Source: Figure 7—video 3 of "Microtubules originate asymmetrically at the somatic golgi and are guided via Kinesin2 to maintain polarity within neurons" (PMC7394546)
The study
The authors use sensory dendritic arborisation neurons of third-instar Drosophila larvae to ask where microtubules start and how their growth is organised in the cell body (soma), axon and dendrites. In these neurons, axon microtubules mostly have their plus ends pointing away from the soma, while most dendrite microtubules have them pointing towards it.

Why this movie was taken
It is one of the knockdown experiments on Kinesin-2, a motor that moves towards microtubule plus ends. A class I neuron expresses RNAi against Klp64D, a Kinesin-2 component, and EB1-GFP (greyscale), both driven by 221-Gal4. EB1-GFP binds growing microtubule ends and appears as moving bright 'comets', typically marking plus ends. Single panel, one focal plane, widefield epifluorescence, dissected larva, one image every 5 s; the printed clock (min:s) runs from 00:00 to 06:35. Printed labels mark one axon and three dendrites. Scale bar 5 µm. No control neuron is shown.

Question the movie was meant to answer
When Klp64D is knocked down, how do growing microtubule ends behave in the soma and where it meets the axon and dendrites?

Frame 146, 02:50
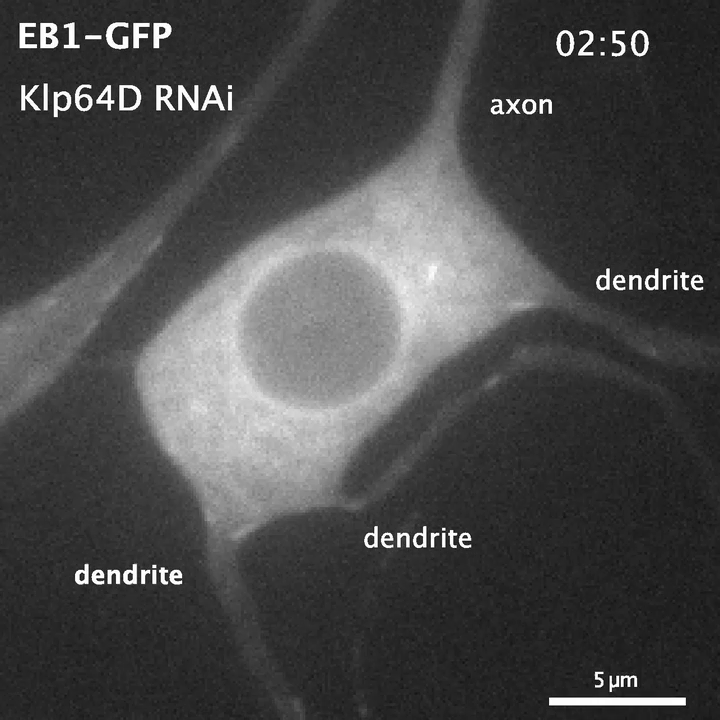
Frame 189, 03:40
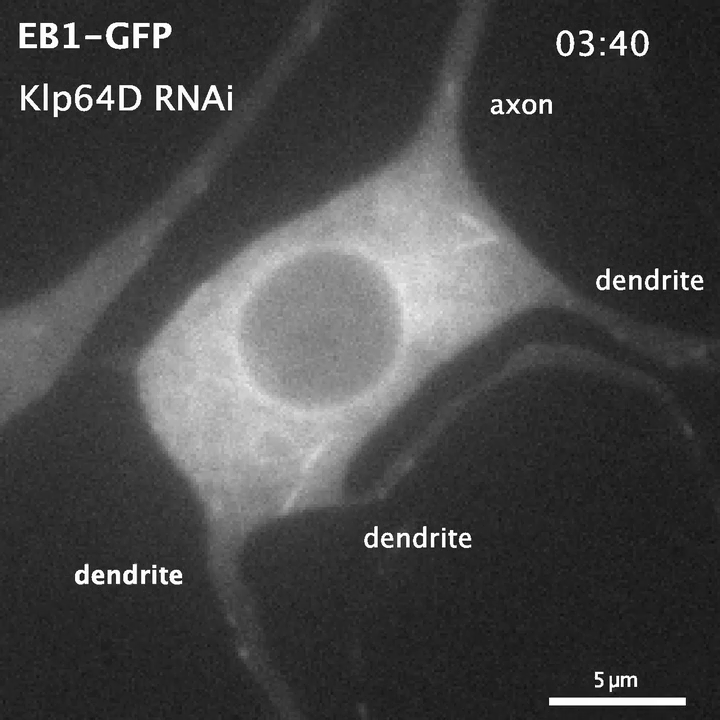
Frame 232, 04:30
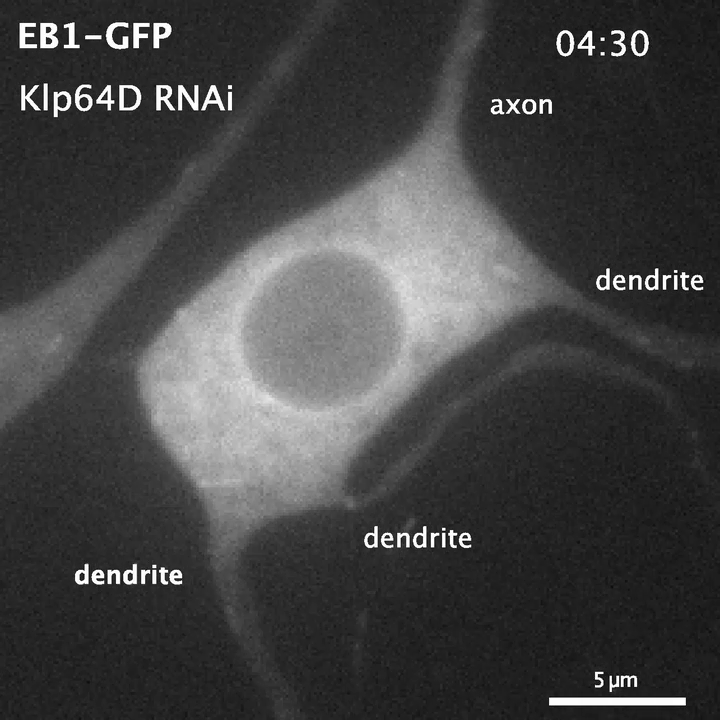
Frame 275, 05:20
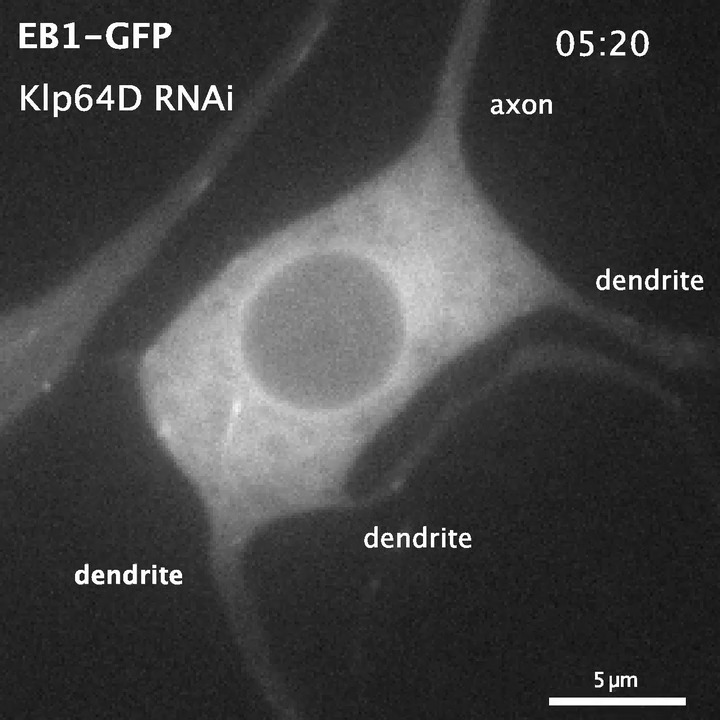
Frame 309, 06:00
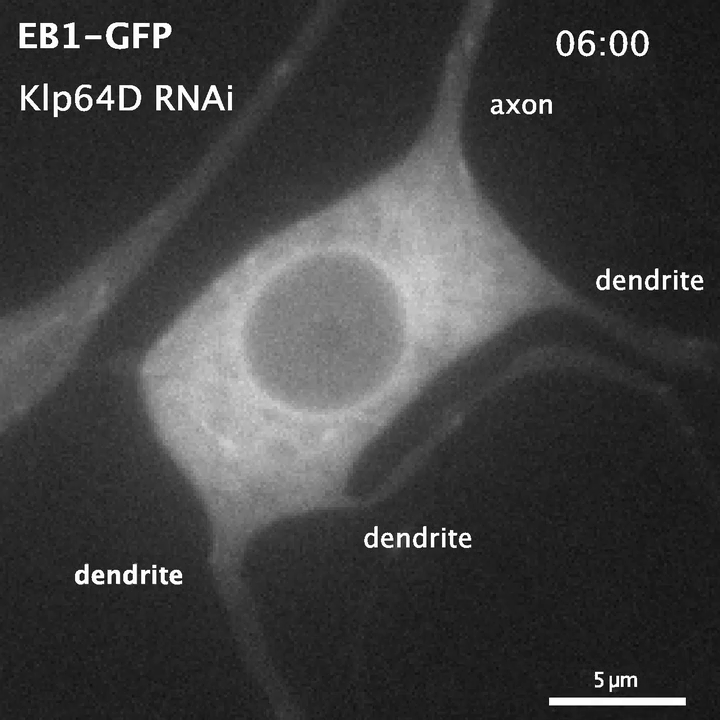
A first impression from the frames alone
A somatic plus end meets the cortex, follows it and enters the upper dendrite. Seen: a tip in the axon-side cytoplasm reaches the cortex by about 03:40-03:45, lies along it at 03:55-04:05, and continues about 2 µm into the dendrite by 04:30. It met the cortex between the two exits and took the dendrite. Inference: without enough Kinesin-2, the angle of contact with the cell edge may choose the exit, so cell shape becomes the default guide. Alternatives are an existing cortical microtubule track or chance. This is the clearest soma-to-dendrite passage in the movie.

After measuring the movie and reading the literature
Microtubule tip follows cell edge into a dendrite
In one neuron depleted of Kinesin-2, one growing microtubule end hit the cell edge, bent along it and grew into a dendrite; the source paper already describes and counts this kind of behaviour, and the movie does not show that contact angle or cell shape chooses the exit.

What the claim needs and lacks comes first. To say that contact angle picks the exit, one must score angle against exit taken in many tips, in knockdown and control cells. Here one tip followed the edge between axon and upper dendrite, in one cell, so that test cannot be run. All microtubules are not marked and cell shape is not changed.

What is seen is one comet, at every time point from 03:35 to 04:30. It runs almost horizontally through the cytoplasm, meets the edge at about 03:45-03:50, slows from about 0.2 to 0.07 µm/s, turns about 45 degrees, runs some 2.8 µm along the edge and grows 2-3 µm down the dendrite. The kymograph line is continuous. A comet leaving the dendrite crosses it at the mouth; a plain crossing fits best, but replacement by a new tip is not fully excluded. Of two checked soma comets hitting this edge, the other came nearly head-on and vanished.

The passage is not special. Another comet enters the same dendrite by its mouth edge earlier (track 58). In the Kap3 RNAi movie at least two author tracks do the same. I saw none in 16 sampled control frames, one cell only.

The source paper already has this. It says Kap3-depleted comets change direction only along or on hitting the cortex or nuclear envelope, and it counts dendrite entry: 65/114 with Kap3 RNAi, 56/80 with Klp64D RNAi citing this movie, and 27.7% in controls. Figure 7B draws it.

I tested two parts of the angle idea. First, do tips keep the side they lean towards? In a linker-free check they do: 21 of 39 contacts in Kap3, 5 of 21 here and 3 of 7 in the control, all above chance, with opposite turns rare. This is expected of a stiff filament and is not special to the knockdown. Second, do shallow contacts survive more? In Kap3 the linker says yes (19/24 against 5/16), but the linker-free count is weaker (15/23 against 6/16, p = 0.11), and this movie shows no clear trend either way (5/9 against 6/12; 3/9 against 2/12). A shallow-follows, steep-dies rule is already published for Drosophila epidermis and used in a plant model.

An existing cortical microtubule as track remains possible, since only growing ends are labelled; nearby visible comets ran the opposite way.

Verdict: the observation holds for one tip; cause and guidance rule are untested; the behaviour is in the source paper.

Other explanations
(1) An existing cortical microtubule is the track: about 20%. For: only growing ends are labelled, so a silent stable track cannot be excluded. Against: comets seen on lines just inside this edge ran the opposite way, towards the axon side (about 02:15-02:40; 03:35-03:55), and Kinesin-2 steering is depleted. (2) Two different tips joined at the crossing at 04:10: about 5%. Against: smooth speed and heading. For: 5 s sampling. (3) Apparent edge-following from movement over the curved surface in one focal plane: about 5%. Against: the tip stays sharp and close to the outline. (4) Noise, drift or display: excluded by persistence over 11 intervals.

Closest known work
Nearest opened: PMC7394546 (source): same behaviour stated, drawn and counted; contact angle against exit is absent. PMC5093320 (opened): in Drosophila embryonic epidermis, EB1-GFP comets hitting the cell border follow it most often below 30 degrees and undergo catastrophe most often above 60 degrees, and cell shape organises the array; no neurites, no Kinesin-2. PMC5834207 (opened): plant simulation, shallow contact leads to tangential growth and steep contact to shrinkage. PMC5940173 (abstract only): Kinesin-2 steering at dendrite branch points. Left as new: only the untested idea that angle selects between axon and dendrite in a neuron.

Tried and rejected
Low-threshold linking gave about 480 detections per frame and false tracks. The stricter linker mislinks: track 17 joins separate comets, track 95 joins an outward and an inward comet; it did not return the target as one track. It also rejects sharp turns, so its 'same side' labels are not evidence; a check repeats the step after contact without it, though contacts are still picked by the linker. Against an angle effect: main movie medians 50 (followed) and 49 degrees (ended), p = 0.53; Kap3 35 and 56 degrees, p = 0.035, lost in the linker-free check (p = 0.11); control only 7 contacts, 2/3 against 1/4, p = 0.49. Registration did not remove three edge halos. Searches, titles and abstracts only, gave no paper measuring contact angle against neurite choice.

